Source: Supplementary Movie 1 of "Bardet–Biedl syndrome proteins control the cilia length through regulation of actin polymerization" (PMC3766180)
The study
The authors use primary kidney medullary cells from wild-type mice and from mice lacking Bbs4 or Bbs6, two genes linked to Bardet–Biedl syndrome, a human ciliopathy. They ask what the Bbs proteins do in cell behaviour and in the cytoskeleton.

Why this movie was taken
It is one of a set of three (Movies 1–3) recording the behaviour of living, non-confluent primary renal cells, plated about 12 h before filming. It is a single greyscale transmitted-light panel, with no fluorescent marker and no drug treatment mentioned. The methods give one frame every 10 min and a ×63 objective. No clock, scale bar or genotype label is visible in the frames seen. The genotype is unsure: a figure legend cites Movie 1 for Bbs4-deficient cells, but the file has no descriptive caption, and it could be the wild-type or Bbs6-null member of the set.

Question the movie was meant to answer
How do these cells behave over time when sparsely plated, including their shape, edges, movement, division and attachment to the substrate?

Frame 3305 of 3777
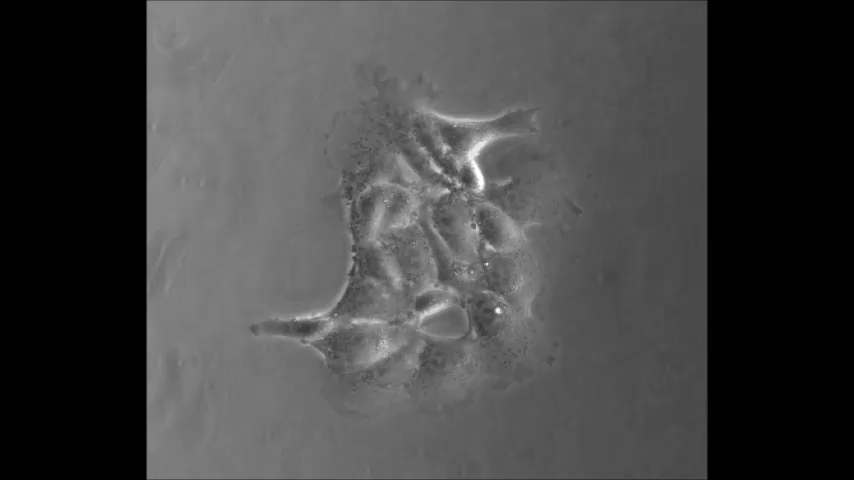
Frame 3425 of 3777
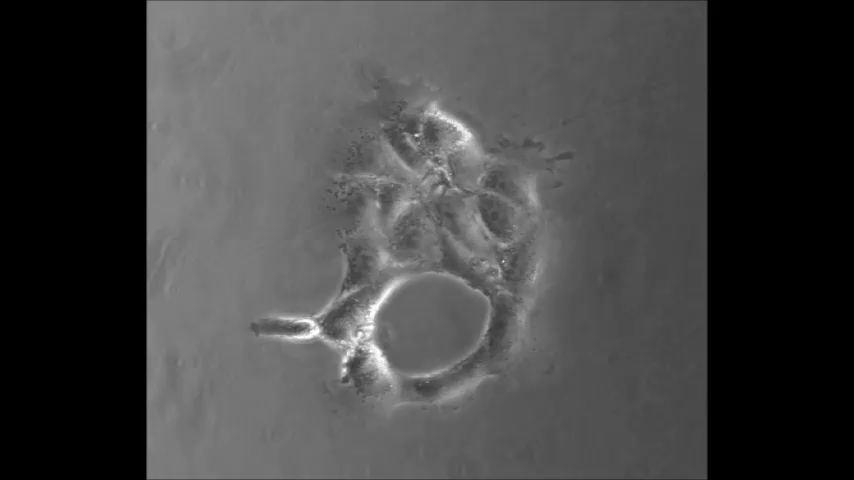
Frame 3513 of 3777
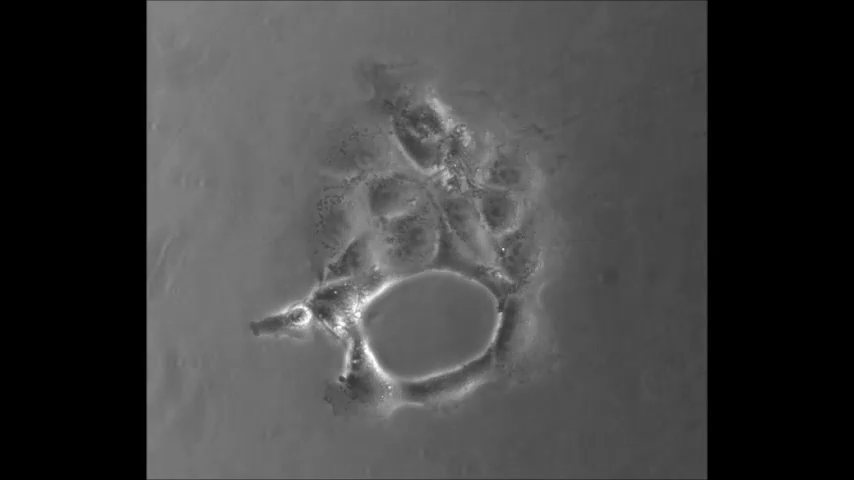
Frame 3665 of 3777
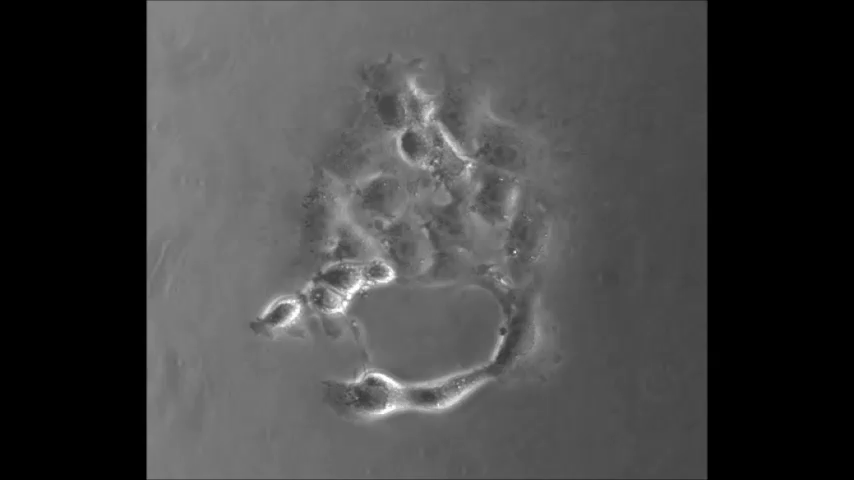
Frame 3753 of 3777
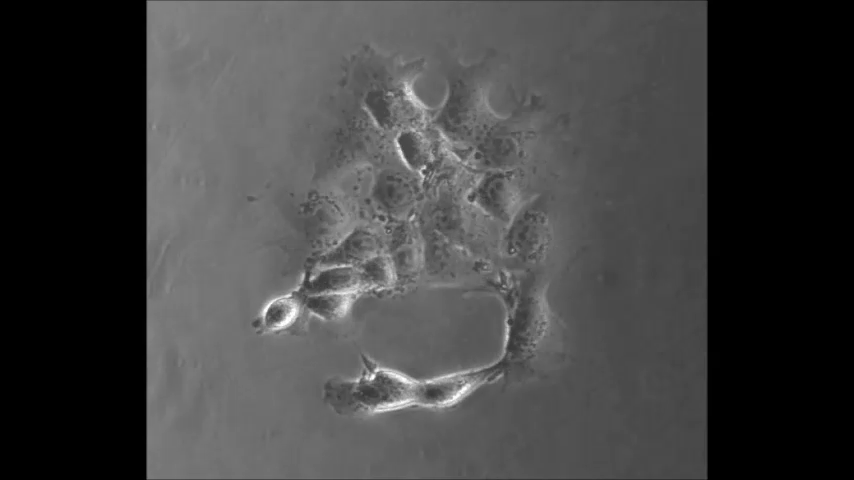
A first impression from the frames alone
Hole opening resembles dewetting of a thin cell sheet and may begin as a transcellular aperture. Seen: the sheet becomes flat and nearly continuous, then a smooth oval appears inside thin cytoplasm, rounds up and widens. Growth slows, the surrounding material gathers into thick bands, one wall thins to a thread, and the thread breaks. Established: dewetting has been used to describe epithelial islands retracting when contractility beats substrate adhesion, and large transcellular tunnels have been described in very thin endothelial cells. Inference: the smooth outline, slowing growth and rim thickening fit a dewetting-like process. The first opening could pass through one ultrathin cell and only later be bordered by several cells. The notes treat it as a gap between cells from the start, which transmitted light cannot settle.

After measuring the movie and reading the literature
A growing hole in a kidney-cell island
In one island of mouse kidney cells a smooth hole opened beside a rounded cell, widened and then stalled while cells around it became a thin ring; it looks more like neighbouring cells pulling apart than a pore through one cell, but neither cause was tested.

What cannot be decided comes first. No junction or membrane is labelled, and the opening falls between two acquired images, so neither where the hole began nor what pulled it open is tested. This is one hole, in one island, in one movie.

The hole itself is real, though its start needs correcting. The bright oval around frame 3217 is a rounded cell. The opening is absent in the image ending at 3291 and present, already smooth and closed, in the next. The file is padded with repeats, about 125 acquired images in all.

The hole widens by about 10 px of equivalent radius per image for three steps, then slows and levels near 55 px. A saturating curve fits the ten points better than a line or power law, but many mechanisms would give that. The interior becomes nearly as smooth as bare substrate. The left wall thins from a cell to two strands, then one, and parts.

The widening is unequal: about 56 px on the left, 25 on the right, and a lower wall that stalls once its cells are thin against a nearly still outer margin. Some measurements go against a simple retraction story. The right wall drifts outward with its outer edge, and the upper rim later moves back inward, so anchoring is seen on one side only and the plateau partly mixes opposing movements. Of three closed pores in this island, two shrank, one after first enlarging; a pore here does not inevitably grow.

In the first image the hole is bounded above by the rounded cell and on the right by an already visible cell boundary. That favours a start at a contact between cells, but the site looked like flat cytoplasm before, so a pore through one cell stays possible.

Neither of two sister movies showed a comparable hole in sampled frames. With about one island per genotype, nothing follows about the mutation. Matching debris ties Figure 1A's Bbs4 row to this movie, ending well before the hole; its 70 min span covers about 36 images, against the stated 10 min interval, so rates in minutes are uncertain.

The passages, figure and supplementary text examined do not report the hole. Raised RhoA and excess focal adhesions are reported. The nearest paper opened shows contractile self-rupture of kidney-cell sheets; spontaneous holes and cellular dewetting are also described. What remains new is one more example in a small primary-cell island. Junction and membrane labels imaged every 10-30 s would decide the onset.

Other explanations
1. Transcellular aperture in one thin cell that later reaches junctions (about 15%). For: smooth oval outline at first sight, flat cytoplasm there before. Against: the first oval abuts a cell boundary and the rounded cell. Untested, not excluded.

2. Uniform dewetting of a film-like sheet (about 10%). For: slowing growth, rim thickening below. Against: unequal directional advance and inward return of the upper rim; 2 of 3 pores shrink.

3. Rounded cell leaves or spreads and exposes a pre-existing gap (about 10% as main cause; may contribute to onset). For: the cell is at the site and appears to become the upper-left wall. Against: area then grows about 15-fold with all four measured sides moving out.

4. Focus, padding or compression artefact (<1%). Padding changes apparent timing only; the hole persists in every later acquired image.

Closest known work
Nearest opened: PMC11525174 (passages). Suspended MDCK monolayers self-rupture when myosin contractility is raised, with cracks in the bulk and along junctions. Same: a sheet opening internally. Differs: no substrate, drug-induced, junctions labelled.

PMC13469578 (opened, passages): model of spontaneous monolayer holes that persist, shrink or heal, citing MDCK holes on soft substrates. Same: persistent and closing holes. Differs: confluent sheet, simulation.

PMC11378474 (opened, passages): review of epithelial active dewetting with rim-like structures, citing holes in S-180 monolayers on non-adhesive substrate (Douezan and Brochard-Wyart 2012, citation only). Same: the dewetting description. Differs: substrate and cell type.

PMC5490010 (opened, passages): transendothelial tunnels open to a plateau and close, with an actomyosin cable. Same: opening to a plateau. Differs: through single exoC3-treated endothelial cells.

PMC10959525 (search abstract only): caveolin-1 limits such tunnels.

Left as new: one unlabelled example in a small, untreated island of primary kidney cells, probably Bbs4-null. No search result described a hole in Bbs-mutant islands.

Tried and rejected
A first radial outline failed, following background shading instead of the rim; replaced by smooth-region segmentation checked on overlays. Areas after 3592 dropped because the mask leaked. The second drift patch was unusable. My earlier statement that the second small pore shrank throughout was wrong: it enlarges to about 2346 and then shrinks. My earlier claim of a generally anchored outer edge is narrowed to the lower side. Interior texture was not measured for the two small pores, so bare substrate there is by appearance. No pixel calibration, so no micrometre values. Genotype dependence not tested: about one island per genotype, one full-size hole.

